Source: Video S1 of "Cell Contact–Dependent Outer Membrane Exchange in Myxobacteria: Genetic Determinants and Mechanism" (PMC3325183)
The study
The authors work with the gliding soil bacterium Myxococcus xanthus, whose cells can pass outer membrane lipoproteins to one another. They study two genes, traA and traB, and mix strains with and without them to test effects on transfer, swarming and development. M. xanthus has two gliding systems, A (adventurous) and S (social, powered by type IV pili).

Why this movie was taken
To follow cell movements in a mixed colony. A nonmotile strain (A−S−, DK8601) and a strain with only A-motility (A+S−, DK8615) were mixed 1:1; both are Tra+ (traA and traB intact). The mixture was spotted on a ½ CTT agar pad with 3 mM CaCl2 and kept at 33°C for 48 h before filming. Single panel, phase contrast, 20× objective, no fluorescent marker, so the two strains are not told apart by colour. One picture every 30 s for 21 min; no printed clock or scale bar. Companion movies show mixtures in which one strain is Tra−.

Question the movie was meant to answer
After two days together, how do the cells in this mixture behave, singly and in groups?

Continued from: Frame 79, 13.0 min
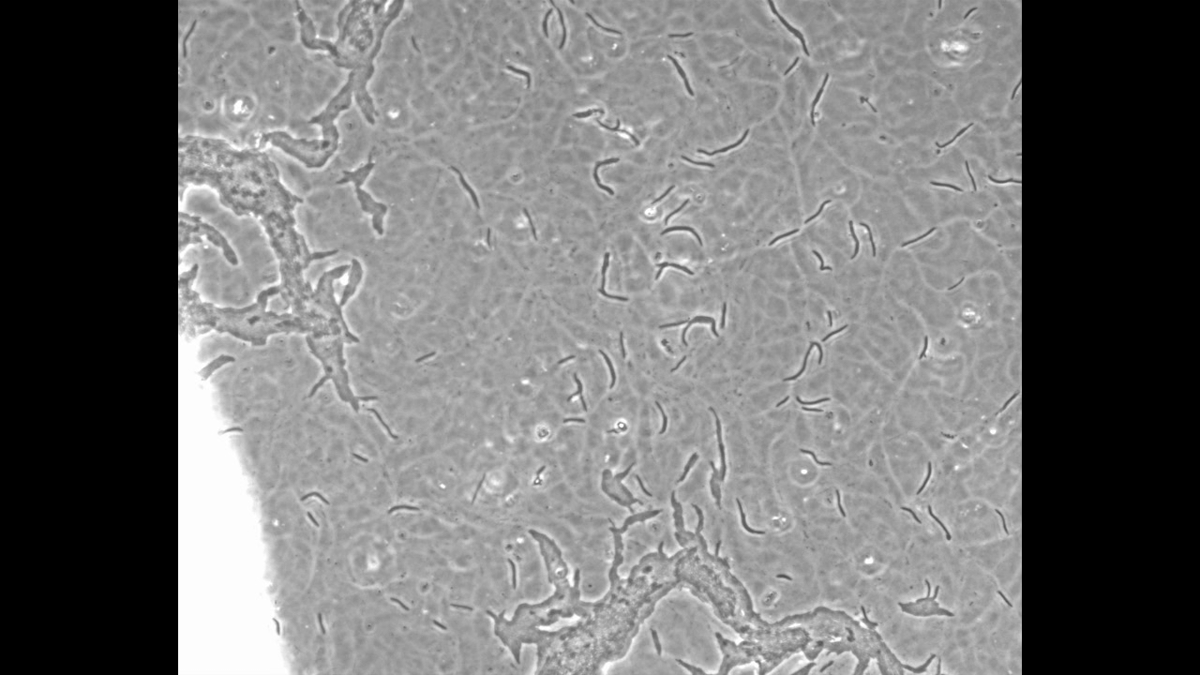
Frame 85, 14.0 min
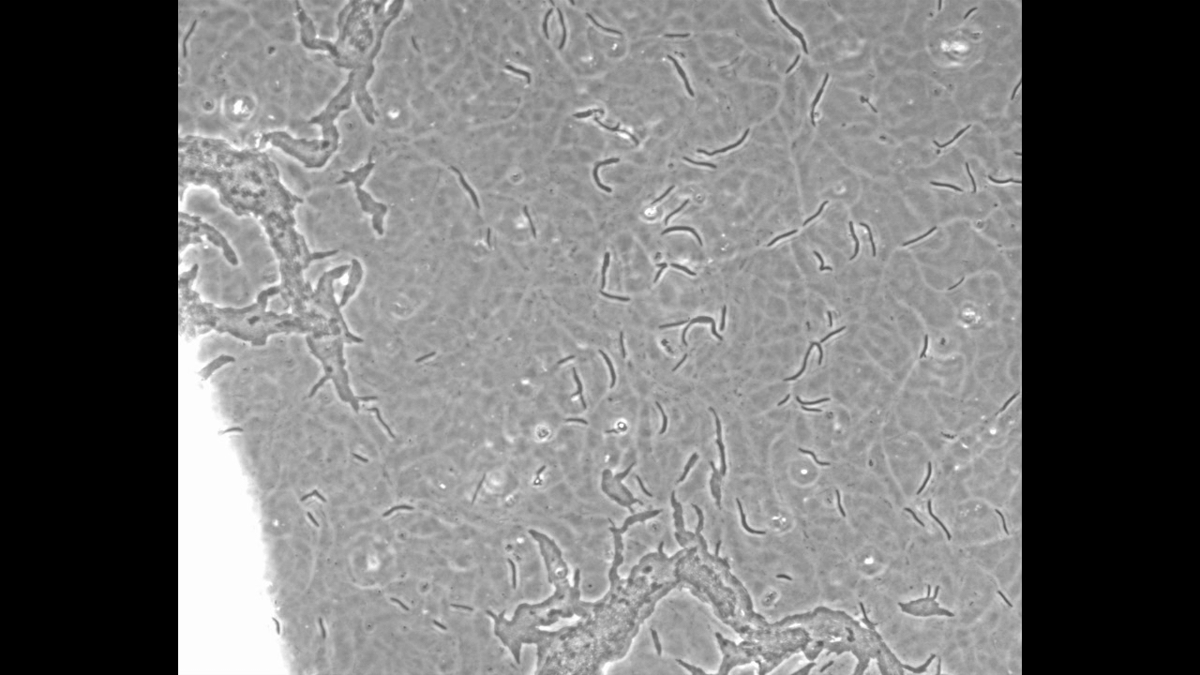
Gliding is still slow, but it is now loosening several end contacts. The central L's foot slides slightly away from its partner, and a narrow gap opens at the corner, so a contact held for about twelve minutes is ending. That is long enough to matter: in other work about a third of a donor's labelled outer membrane protein reached its partner after 12 min of contact (PMC3721248), though nothing here reports transfer. Just to the upper right, an arched group separates into two shorter cells that had been touching end to end.

Near the agar-free edge, the bent mover develops a sharp notch at its apex, where its two halves are being pressed together side by side. It may be a single flexible cell starting a hairpin or an end-to-end pair hinging at its joint. The longer rod beside it keeps gliding leftward, its leading end still dipping, without reversing.

Right of centre, a slanting rod shifts lengthwise until it almost touches the hooked rod below it. At the base of the left raft's finger, a cell's tip begins to slide out onto the agar, so although the raft bodies stay fixed, their edges are not.

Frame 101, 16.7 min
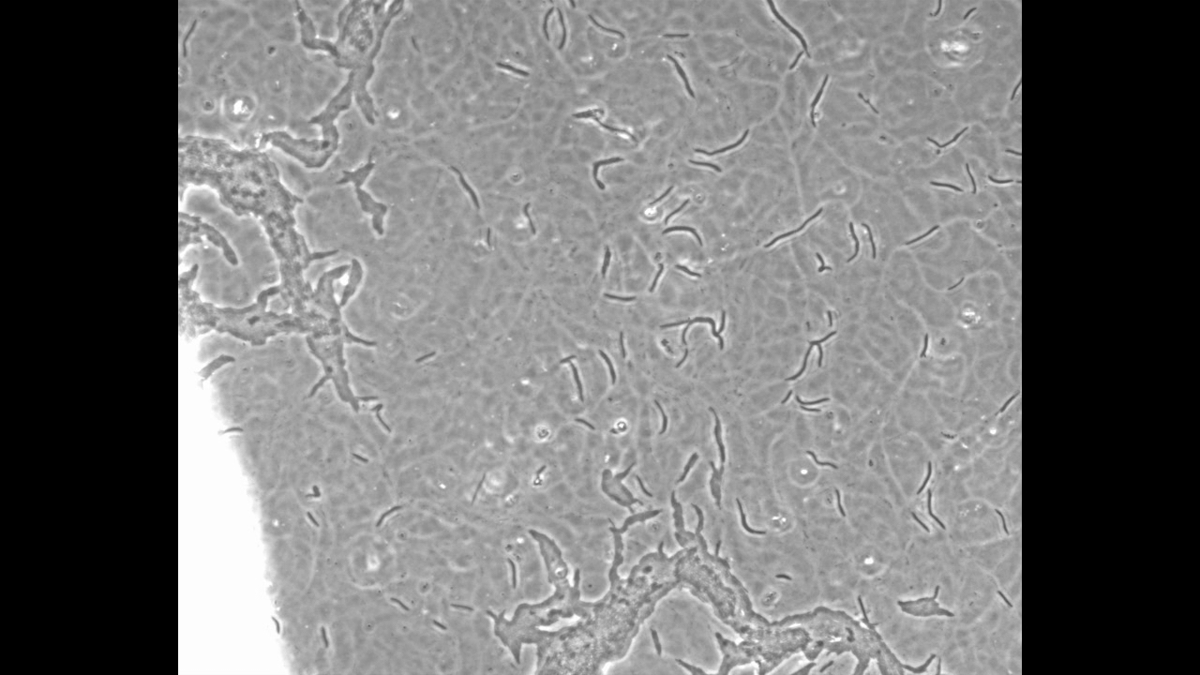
A-motile cells are still gliding, and more contacts are being exchanged. The upper cell of the end-to-end pair right of centre, which had crept away up the shared line, keeps backing down it over about two minutes and closes the gap, while its partner shifts only slightly. Pole switching on a slime trail would explain this retreat: a reversing cell can restore a contact, and with it an opportunity for TraA/TraB exchange.

Elsewhere, the central L separates completely as its upright moves up and its foot moves away, and the two halves of the former arch also part. To their lower left, a rod slides lengthwise into a short neighbour, forming a new T. At lower right, two adjacent rods move in opposite directions, which rules out pad drift, and the hooked rod finishes sliding into the branched cluster.

Near the agar-free edge, the notched mover folds until its end-to-end extent is roughly halved, leaving one cell or two unresolved; the longer rod keeps advancing, its front curving downward. Raft bodies stay fixed, but the cell at the finger's base keeps sliding outward, and another glides up the chain beside the lower raft, using its neighbours as a track.

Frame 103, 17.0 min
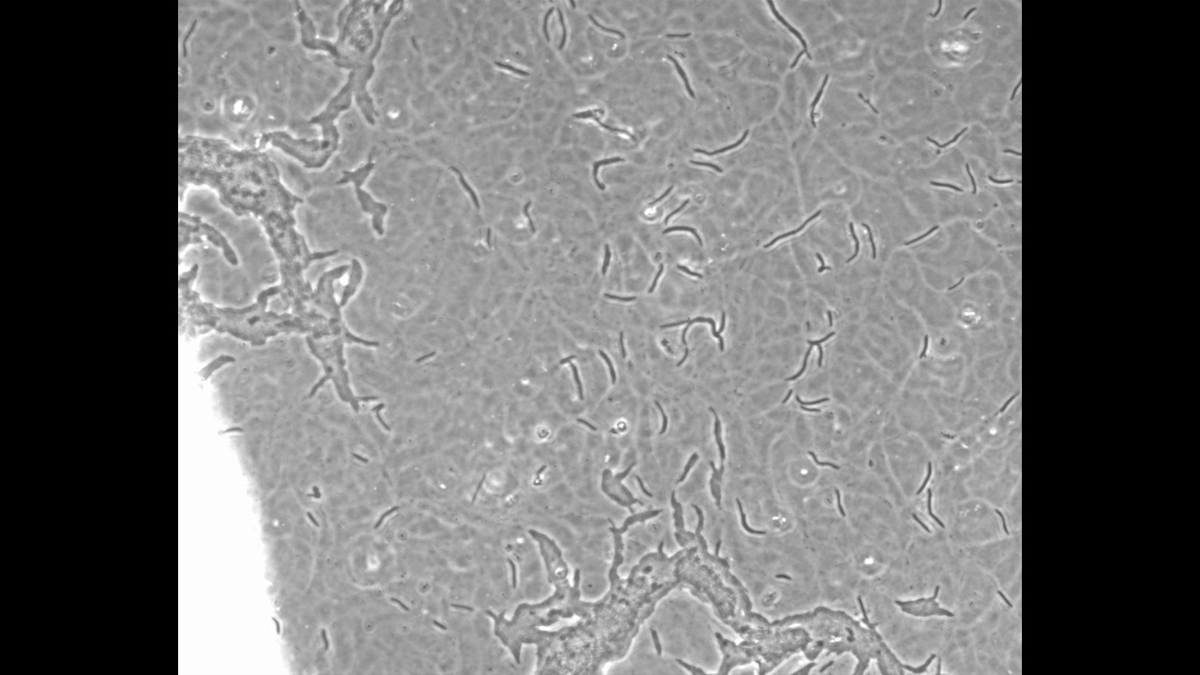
The community is nearly still over this half minute or less, and the few movers shift only slightly. The longer rod near the agar-free edge continues its run: its downturned front advances slightly and its rear follows, while its short neighbours stay put. Both ends moving together, in the direction held for several minutes, fits continued A-motility without reversal. At the base of the left raft's finger, the emerging cell also gains a little.

Right of centre, the end-to-end pair stays closed, with at most a slight further shift down the shared line. That is consistent with the upper cell's earlier reversal, but too small to show that it is still pushing.

The folded mover keeps its compact shape, so whether it is one cell or two remains open. The new T to the left of centre persists, as do the separated halves of the former L and arch. Raft bodies are unchanged, leaving their contacts available for TraA/TraB exchange. Such stillness does not identify the nonmotile strain.

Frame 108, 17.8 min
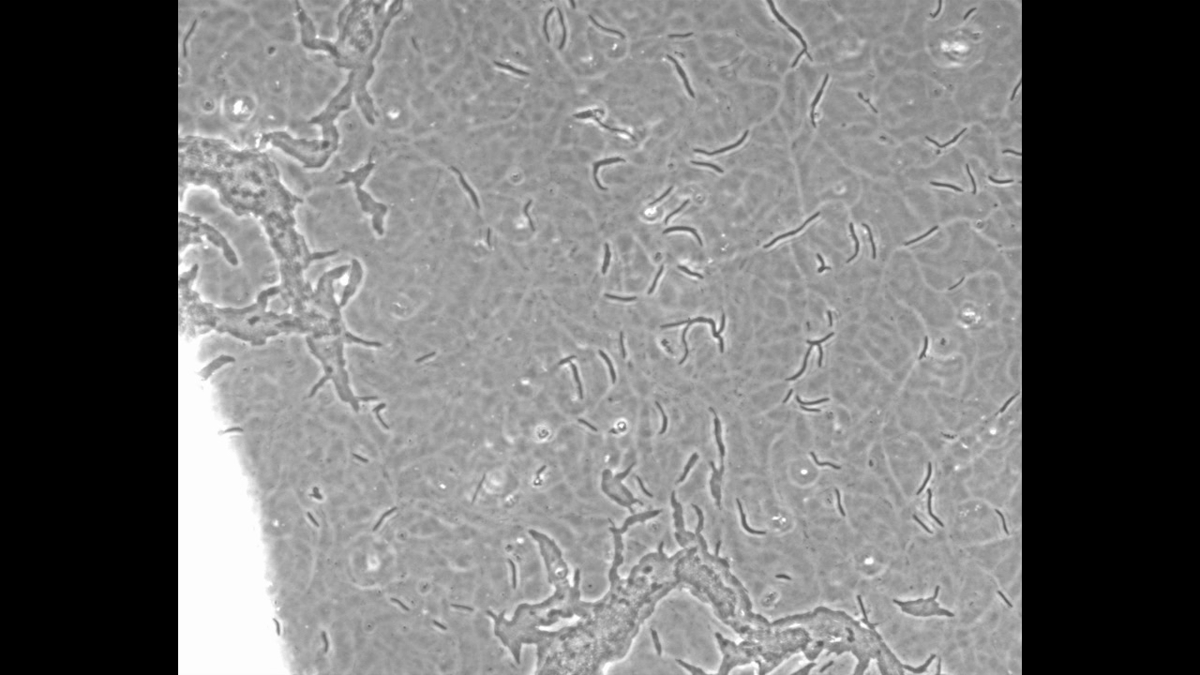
A-motility is still moving few cells, and only by small steps. The longer rod near the agar-free edge continues its run: its downturned front advances a little further and its rear follows, so it has now gone many minutes without visible reversal, unlike the upper cell of the pair right of centre, which probably reversed earlier.

At the base of the left raft's finger, the emerging cell pushes its free tip slightly farther out onto the agar, while the finger itself stays fixed. It has been doing this steadily for about four minutes, which fits a cell gliding outward along its neighbours better than a bend relaxing. Raft-edge cells can therefore move while the raft body looks static. Below the finger, the hooked upper end of the rod or overlapping pair becomes slightly more distinct, too little to settle whether two cells are present.

The folded mover remains compact without net travel, and the new T stays joined, leaving that contact available for TraA/TraB exchange.

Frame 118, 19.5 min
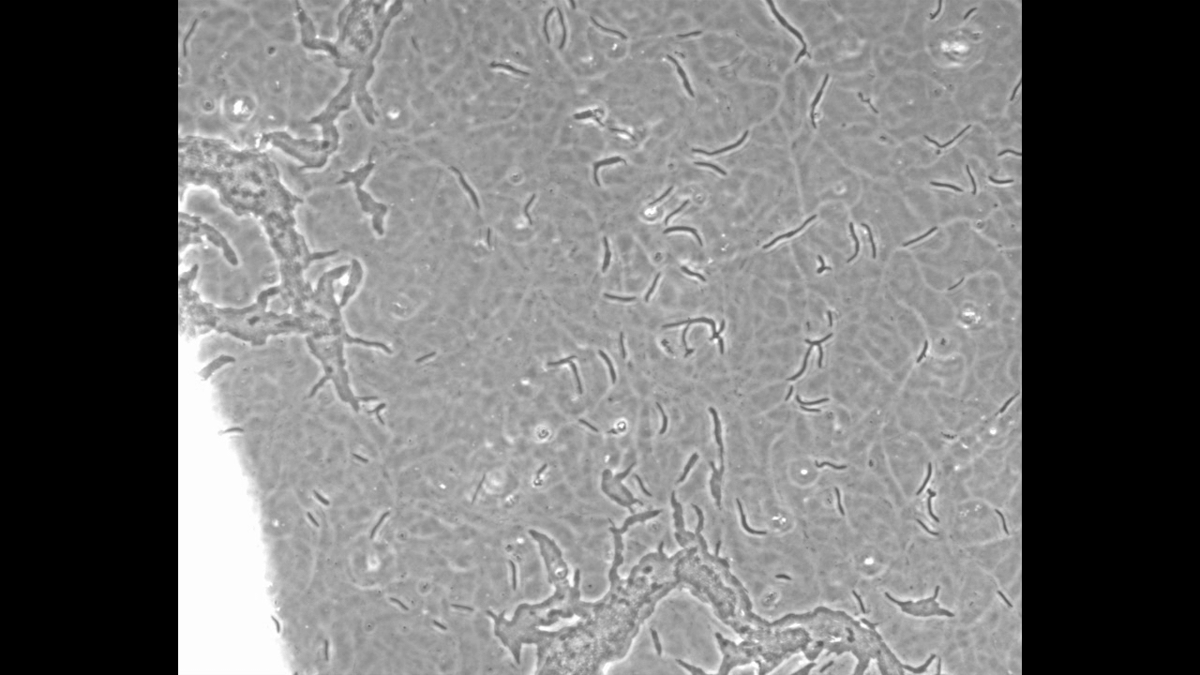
The folded cell near the agar-free edge does not reopen. Over about a minute its remaining free arm closes against the body, and it becomes a smooth rod that is thicker and only about half as long as before it folded, matching the length of its short neighbour. This fits two halves lying side by side: either one flexible cell bent into a hairpin or an end-to-end pair closed like a jackknife. If they are two cells, an end contact has become a long side contact, with more surface for TraA/TraB exchange.

The longer rod nearby still glides down and away from the raft finger without reversing. At the left raft, the protruding cell keeps extending its tip in steps, supporting outward sliding along neighbours. Just below the finger, the hooked rod becomes a branched shape, strengthening the two-cell reading.

At the lower raft's right arm, a rod draws away from the edge, ending that visible contact. At lower right, a tip pushes out of the far end of the small cluster that swallowed a gliding rod earlier, possibly the same cell. The T's crossbar left of centre slides outward while still joined. Raft bodies stay fixed.

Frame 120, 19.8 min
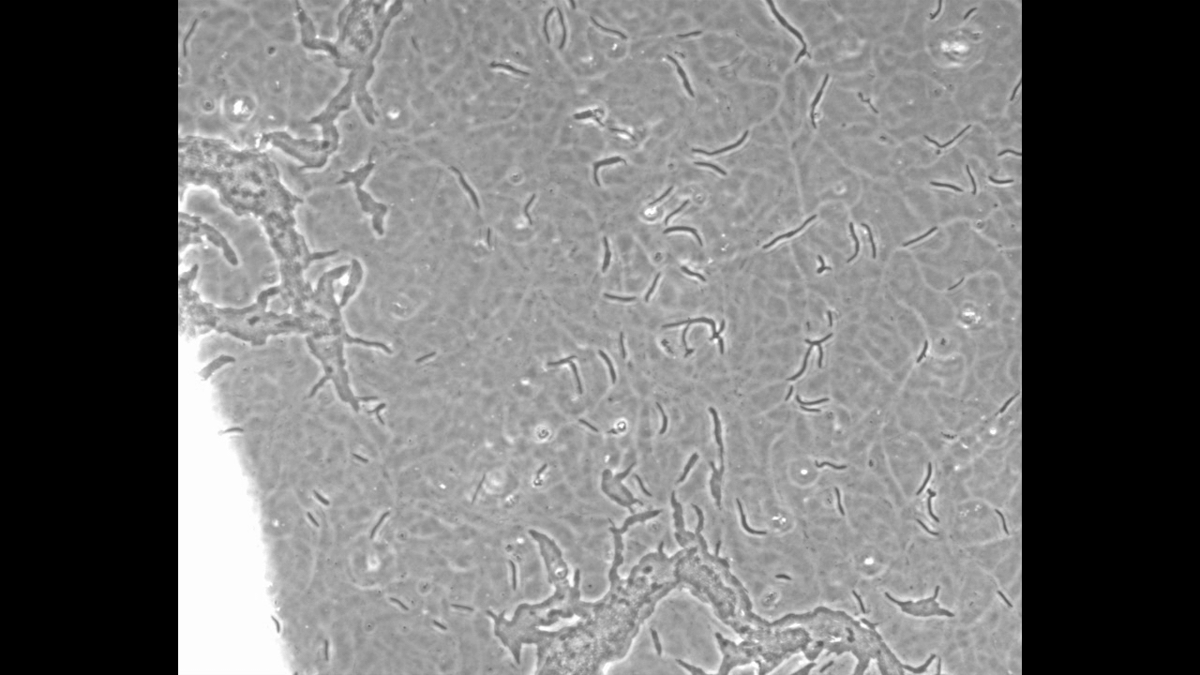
The two moments compared here come from the same 30 s picture, so the community shows no change and none could be seen. The doubled rod near the agar-free edge, the protruding cell on the left raft, the branched pair below its finger and the T left of centre are identical in both views. This stillness says nothing about pausing by A-motile cells and is no mark of the nonmotile strain.

The interval therefore neither supports nor weakens the earlier readings of outward sliding at the raft edge or of two halves closing side by side, and the contacts available for TraA/TraB exchange are unchanged.

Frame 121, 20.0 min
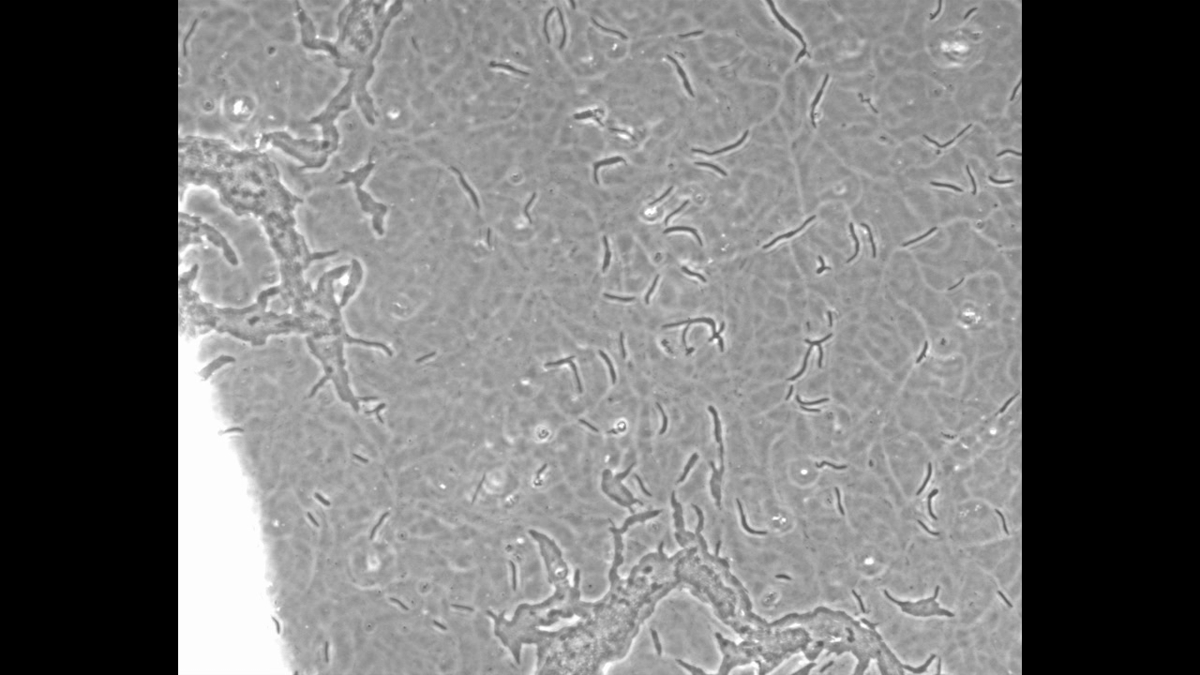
A few cells make small A-motility-like movements, while the raft bodies and most isolated rods stay put. The clearest change is at lower right, where the kinked upper part of a rod closes into a shorter, thicker segment and its tip parts from the rod above it. The lower end keeps sliding up meanwhile, so the rod is probably doubling back on itself or, if it is an end-to-end pair, one half is sliding alongside the other. Either way, a possible site for TraA/TraB exchange with the upper rod closes.

Left of centre, the T's crossbar slides slightly farther outward along its own axis, continuing its earlier direction while the upright stays nearly in place. The contact persists, so one cell can glide past another without immediately breaking away.

The doubled rod near the agar-free edge stays thick and short. At the base of the left raft's finger, the protruding cell gains a little more. This brief near-stillness does not identify the nonmotile strain.

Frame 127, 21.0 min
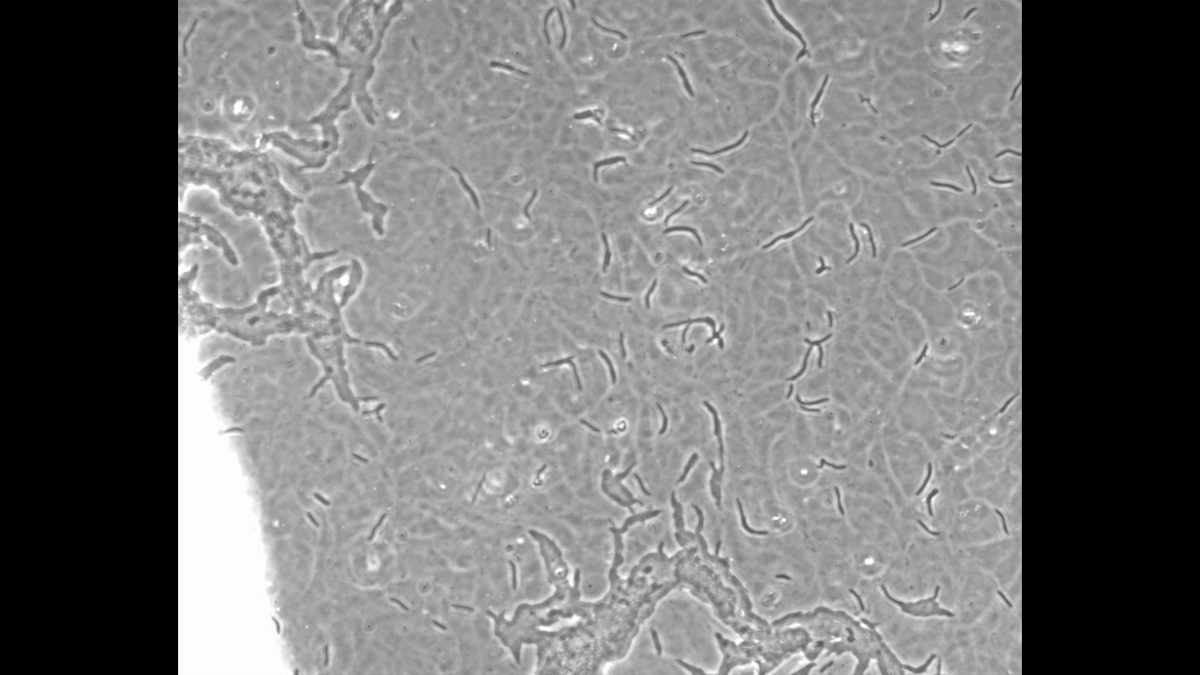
At the end of the movie, a few cells at raft edges and in small groups still glide slowly, while the raft bodies and many isolated rods stay put. Beside the lower raft, the cell that has been gliding up the chain since leaving its end contact now pushes past the chain's free tip, having covered about three body lengths along its neighbours. At the left raft, the protruding cell's rear comes clear of the margin and a gap opens behind it, so a cell has left the raft.

The T's crossbar continues outward and now touches the upright mainly near its inner end, so this TraA/TraB-competent contact is close to ending. The upright of the former L lengthens upward while its lower end stays fixed, probably two overlapping cells sliding apart. Its old foot, which had been moving away, has turned back, a second change of direction after the one near 10 min; such back-and-forth fits the roughly 8 min reversal period reported for wild-type cells (PMC8651087).

Over 21 minutes, some cells in this Tra+ mixture clearly retain active, probably A-type, gliding. Without strain labels, the still cells cannot be assigned to the nonmotile parent.

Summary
*Myxococcus xanthus* A-motility drives single cells along their long axis through Agl–Glt adhesion complexes (known from other work). With no S-motility in either strain, TraA/TraB exchange depends on contacts made by gliding or already present in groups.

At 0 min the community comprised branching rafts and scattered rods among probable slime trails. Over 21 min raft bodies hardly changed. Of the 27 best-isolated rods and small groups, about half moved off their starting place and just over two-fifths stayed; independent directions rule out drift. Near the agar-free edge, one rod glided from about 2 min onward without visible reversal. Another, bent at 0 min, opened, travelled, then folded from 14 min and ended thicker and about half as long. Right of centre, an end-to-end pair parted by 10 min and rejoined by about 16 min after its upper cell turned back at 12 min. The central L and T contact lasted from about 2 to 14 min, then broke. A raft-edge cell slid out from about 13 min and left the raft by 21 min; another glided some three body lengths up a chain of neighbours. Fading at 7.5 min was a focus change.

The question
Largely answered for this mixture. Singly, about half of the isolated cells glide, bend and sometimes reverse, at only about 0.1–0.2 body lengths per minute, against about 0.4 expected from typical gliding elsewhere (PMC10803039). In groups, contacts form and break, raft bodies stay put, and cells slip along or off their edges (13–21 min). No coordinated group advance appears. The companion movies, each with one Tra− partner, are far livelier: across the whole field, about 80% of rod-sized objects kept their place over 9.5 min here, but only about 10% in either companion (assuming the same 30 s interval). That supports a block needing Tra on both partners, though cell density differs between fields. In later work, nonmotile strains blocked swarming only of partners with matching TraA (PMC3820747), and in one such pairing the cause was a toxin, SitA1, delivered by outer membrane exchange and killing motile cells (PMC5562445). Nothing here reports transfer or death, and the still cells could simply be the nonmotile half.

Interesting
1. The trail network is far more extensive than current movement. Motility may have declined over 48 h as exchange proceeded, or slow gliding accumulated. I am fairly sure of the mismatch, unsure of the cause. Test: label strains and film from 0 to 48 h with a viability dye and an A-motile-only control.

2. Two cells turned back along their own paths: the pair's upper cell (12 min), and the foot of the central L (about 10 and 19 min). Reversal could repeatedly restore exchange contacts. Fairly sure of the turns; pulling by a partner is possible. Test: track a pole marker such as MglA or AglZ alongside a transferable fluorescent lipoprotein, including nonreversing *frz* mutants.

3. Several rods closed to about half their length, thicker and side by side (near the agar-free edge, 14–20 min; lower right, 14–21 min), and others opened from such a fold. They may be end-to-end pairs hinging at the joint, or hairpinned single cells. Sure of the folding, unsure which. Test: membrane stain at high magnification to look for a septum or gap at the hinge.

